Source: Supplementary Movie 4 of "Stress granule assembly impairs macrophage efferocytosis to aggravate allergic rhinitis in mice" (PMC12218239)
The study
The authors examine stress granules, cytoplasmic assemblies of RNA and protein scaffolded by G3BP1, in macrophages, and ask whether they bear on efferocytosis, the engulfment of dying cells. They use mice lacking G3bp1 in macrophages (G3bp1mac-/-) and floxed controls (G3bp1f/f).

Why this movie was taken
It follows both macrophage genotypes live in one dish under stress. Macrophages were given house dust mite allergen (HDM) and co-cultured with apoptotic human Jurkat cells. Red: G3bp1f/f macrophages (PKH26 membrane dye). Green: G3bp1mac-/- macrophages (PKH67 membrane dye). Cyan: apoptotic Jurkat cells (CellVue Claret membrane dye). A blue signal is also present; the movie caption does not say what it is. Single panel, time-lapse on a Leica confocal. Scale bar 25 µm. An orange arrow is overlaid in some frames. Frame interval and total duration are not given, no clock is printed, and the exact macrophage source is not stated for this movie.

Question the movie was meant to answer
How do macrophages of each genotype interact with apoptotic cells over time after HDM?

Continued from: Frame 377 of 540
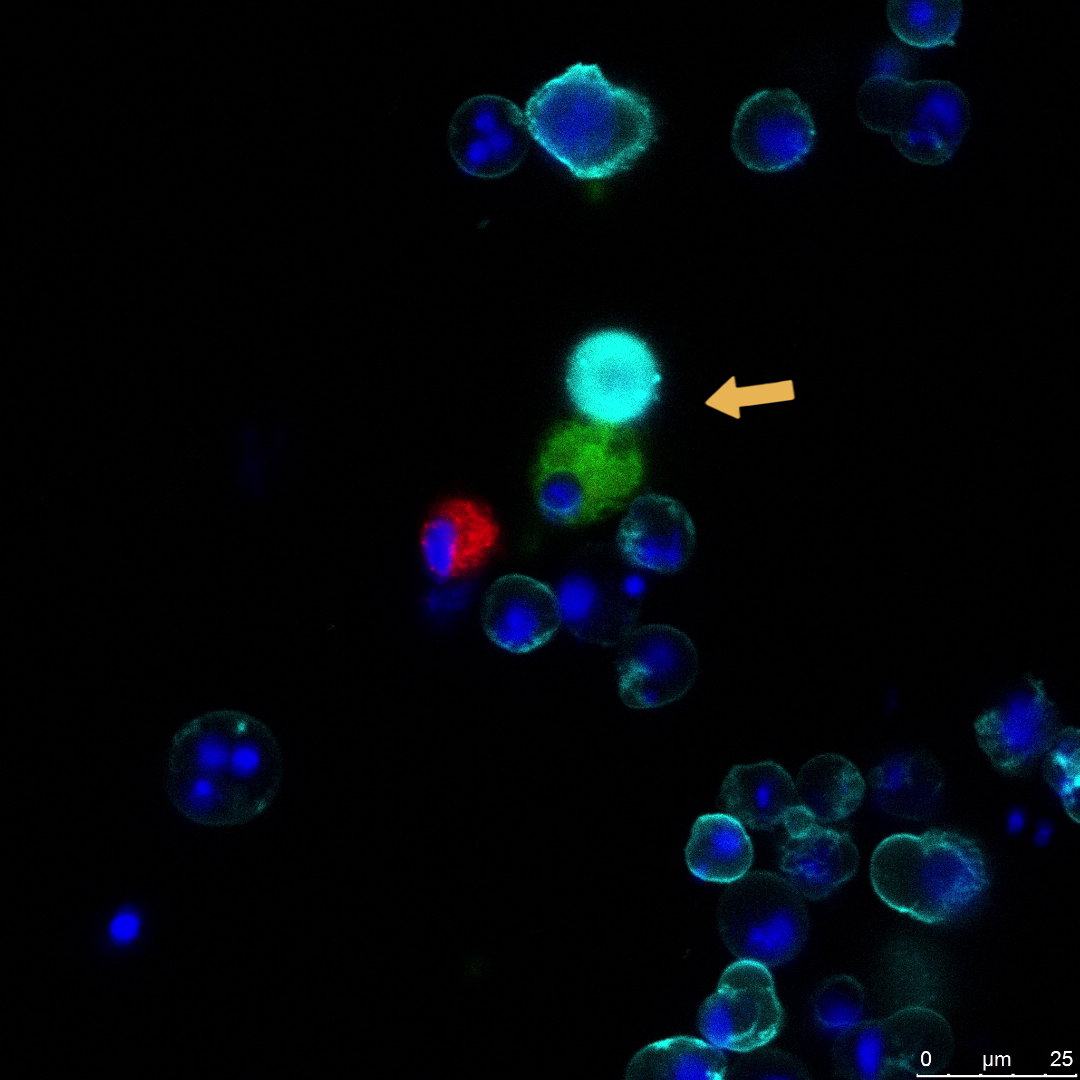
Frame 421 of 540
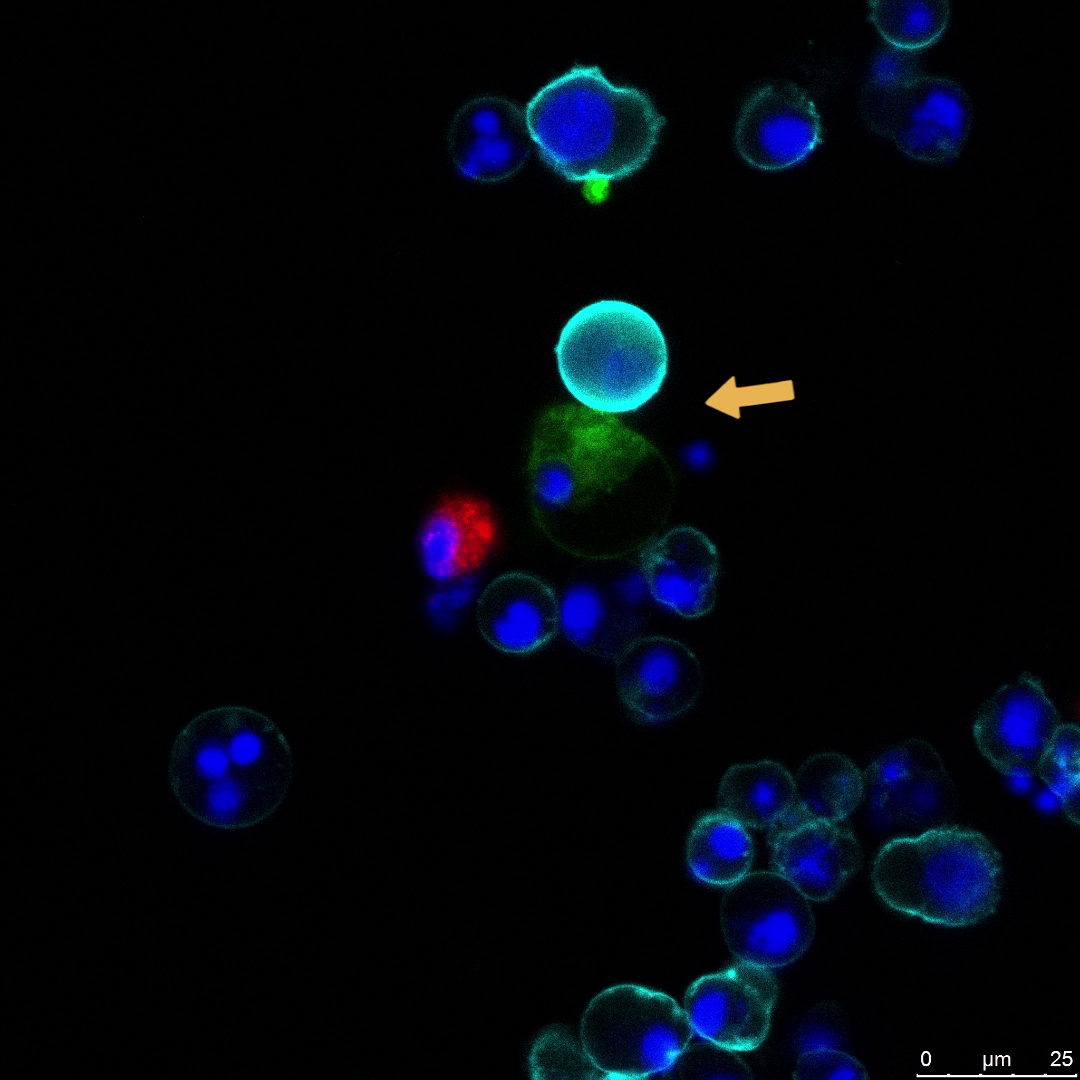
The knockout macrophage is ballooning instead of engulfing. A large, rounded, dye-poor bulge now extends from its lower side, bounded by a thin PKH67-labelled membrane, while granular PKH67-rich cytoplasm is confined to the part facing the bright prey. The bulge appears in a single step, widening the cell from roughly 17 to 22 µm, and then sharpens more than it grows, its far edge advancing by less than 1 µm. The swelling was therefore fast compared with the spacing of the images. Focus also shifts, bringing the PKH67-positive body under the large Jurkat cell back into view, but the original target moves several micrometres outward and deforms as the bulge reaches it, supporting real expansion. Probably fluid entered as membrane separated from the actin cortex, forming a giant bleb; a huge vacuole is possible, as is early lytic death, since macrophages dying by pyroptosis can balloon strongly (PMC9754625).

The bulge contains no Claret and lies away from the bright Jurkat cell, so it isn't a phagocytic cup. That prey stays in contact with a closed rim. The rim now outshines its interior, weakening the earlier suggestion of leaky internal labelling; the filled profile was probably a cap near its surface. The control still lacks clear contact with Claret-labelled prey.

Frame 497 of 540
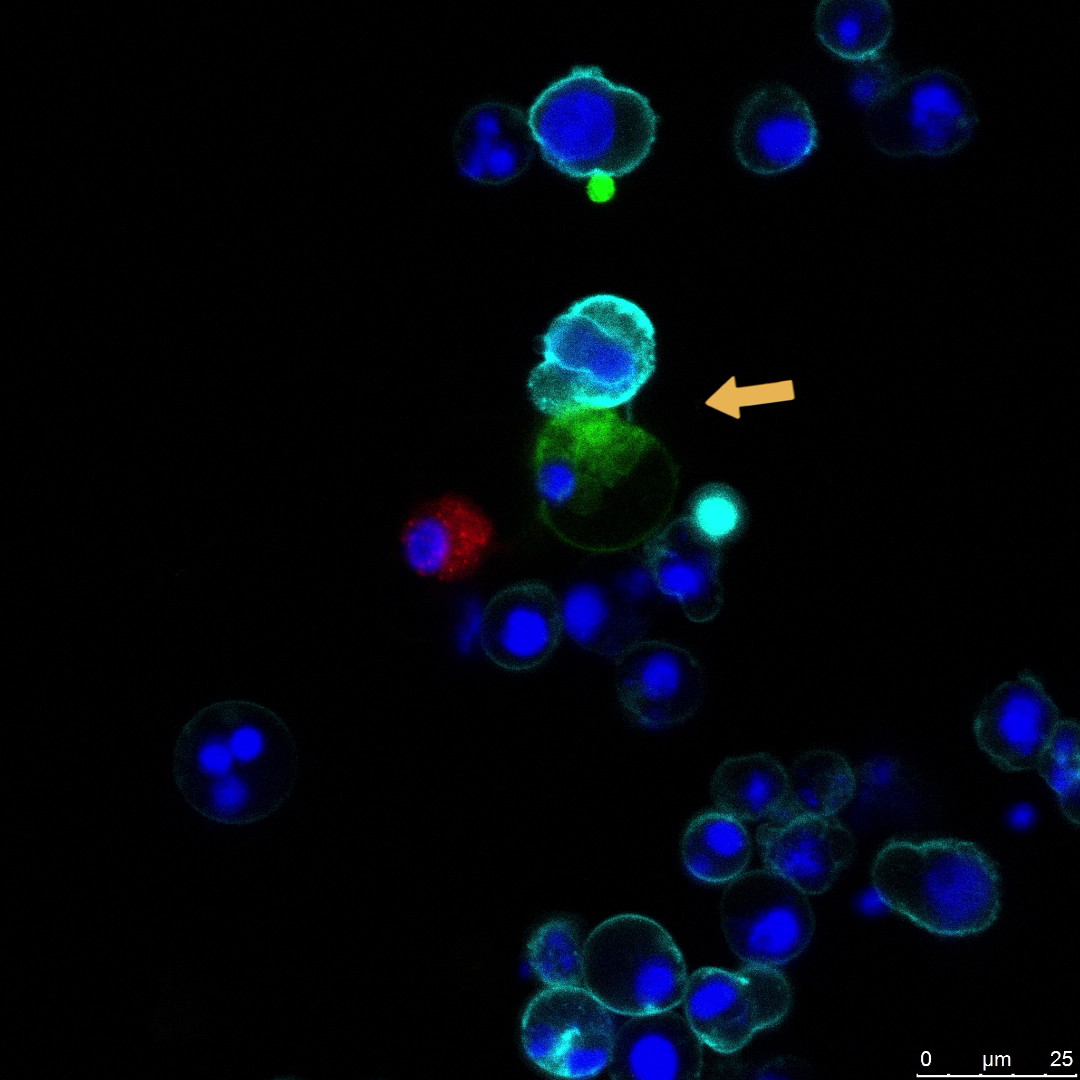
Both macrophages have now ballooned, so the swelling is not special to the knockout. Two large, dye-poor bulges rise from the control, each bounded by a very faint PKH26-labelled membrane. They start small, then expand over successive images: the larger, roughly 20 µm across, advances about 9 µm and comes to rest against or very near the knockout; the other reaches roughly 13 µm. As they form, the control's PKH26 dims by about a quarter and turns punctate, while nearby prey keeps its focus, so the change is real. The lower bulge pushes aside the Claret-poor body, which ends up wedged between it and a Jurkat cell. Shared causes such as HDM stress, late lytic death or light damage are therefore more likely than loss of G3BP1.

The bright Jurkat cell is also breaking up while the knockout holds it. It turns ruffled in one step, with a torn Claret-positive fragment beside it, then grows a lobe next to the contact, probably by late apoptotic blebbing. Claret outlines a compartment around its unidentified signal, reviving the idea of labelled internal membranes, though overlapping blebs could look similar. PKH67-rich cytoplasm stays pressed against it, but no cup climbs around it and no Claret appears inside. The knockout's bulge persists. The original target buds a small lobe, and a bright Claret-positive body lands beside it.

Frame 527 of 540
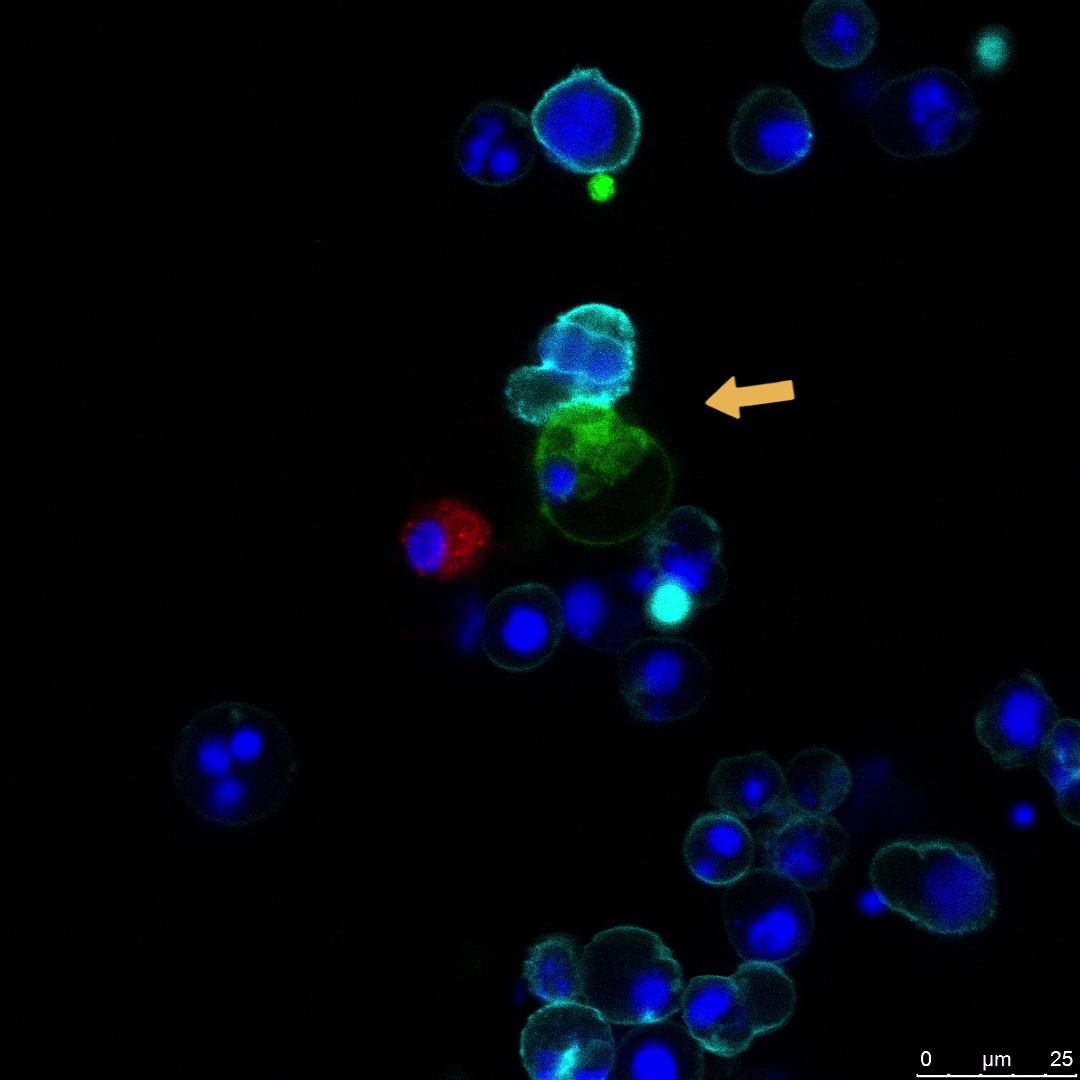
The bright Jurkat cell keeps falling apart while the knockout macrophage holds it without engulfing it, and both macrophages stay ballooned. The lobe beside the contact pushes out in one step and then holds, while the main body narrows. This fits cortical contraction squeezing cytoplasm into a large apoptotic bleb, though rolling could contribute. Its unidentified signal now looks two-lobed, possibly nuclear fragmentation. The later speckling of its Claret rim is less telling, because other prey rims turn patchy too, suggesting a slight focus change.

The PKH67-rich edge fits into the notch between lobe and body, but it doesn't climb around either, and no Claret is seen inside. Vacuoles stand out more in the granular cytoplasm, and the knockout's giant bulge stays. The control's two faint PKH26-edged bulges also persist, the upper one against or very near the knockout and the lower one pressed to the Claret-poor body. Swelling that lasts in both cells favours a stable osmotic change or lytic death over ordinary blebs that soon retract.

The bright body has moved round the original target, which now shows a lobe facing the bulge. The two probably rolled together. The control still lacks clear contact with Claret-labelled prey, so this field shows a knockout contact without visible uptake, but no fair comparison.

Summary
Efferocytosis requires a macrophage to recognise an apoptotic cell, hold it, wrap it in an actin-driven cup and seal it inside. Here one macrophage of each genotype stayed almost stationary while drift delivered the prey. By frame 61 a Jurkat cell rested against the knockout and remained there for hundreds of frames with its Claret-labelled rim closed; nearby prey was equally fixed, so adhesion to the dish could explain this. Other prey touched the knockout briefly and left (frames 93–107 and before 311). Jurkat cells also stuck to one another, moving as groups. By frame 377 a brightly labelled Jurkat cell had reached the knockout's upper edge and stayed. From about frame 391 the knockout carried a giant dye-poor bulge on the opposite side, and from about frame 466 the control swelled too, into two thin-walled bulges with faint PKH26-labelled edges. By frames 497–527 the bright prey was ruffled and lobed. The knockout's PKH67-rich cytoplasm fitted against it, but no cup closed and no Claret was seen inside. The control gained no clear contact with Claret-labelled prey. The scene changes in steps, about once every 15 frames, and no clock is given, so rates are unknown.

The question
The movie answers this partly. The knockout macrophage made both brief and lasting contacts with apoptotic cells after HDM (frames 61–527), and its last contact, marked by the arrow, was close and sustained (frames 377–527). The control touched only a Claret-poor body, which its own swelling pushed aside (frames 466–497). Stronger prey binding without G3BP1 would fit this, but so would chance delivery by drift, and neither genotype visibly completed engulfment. Both cells had ballooned by the end, so late contacts may involve failing macrophages. With one cell of each genotype, unequal prey supply, a single focal plane and no stress-granule label, the movie cannot show that G3BP1 caused the difference. Many macrophages, scored in three dimensions for contacts, internalised prey and viability, would be needed.

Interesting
Both macrophages ballooned, the knockout from about frame 391 and the control from about frame 466, and both stayed swollen to the end. Pyroptotic macrophages can balloon in this way (PMC9754625), and membrane blebbing and vacuoles are also recognised signs of light damage (PMC11567556); HDM stress or a huge vacuole in the knockout are other options. Confidence is high that the bulges formed, low on their cause, and one cell each cannot show that the earlier knockout swelling reflects genotype. A membrane-impermeant death dye, an actin reporter, fluid-phase dextran and an unscanned field would separate these.

The unidentified signal grew stronger inside many Jurkat cells between frames 1 and 527, and in the knockout macrophage's dye-poor pocket well before it swelled. If it is a DNA dye, slow loading probably contributes, although leakier membranes in secondary necrosis or focus could add to it. Confidence is moderate. Identify the dye and add annexin V with an impermeant DNA dye.

One isolated Jurkat cell shows two uneven patches of this signal at frame 197, a bar with a smaller patch at 311 and three round bodies from 377 to 527. This suggests nuclear fragmentation, but rolling is possible. Confidence is low to moderate. Three-dimensional imaging with a caspase reporter would test it.

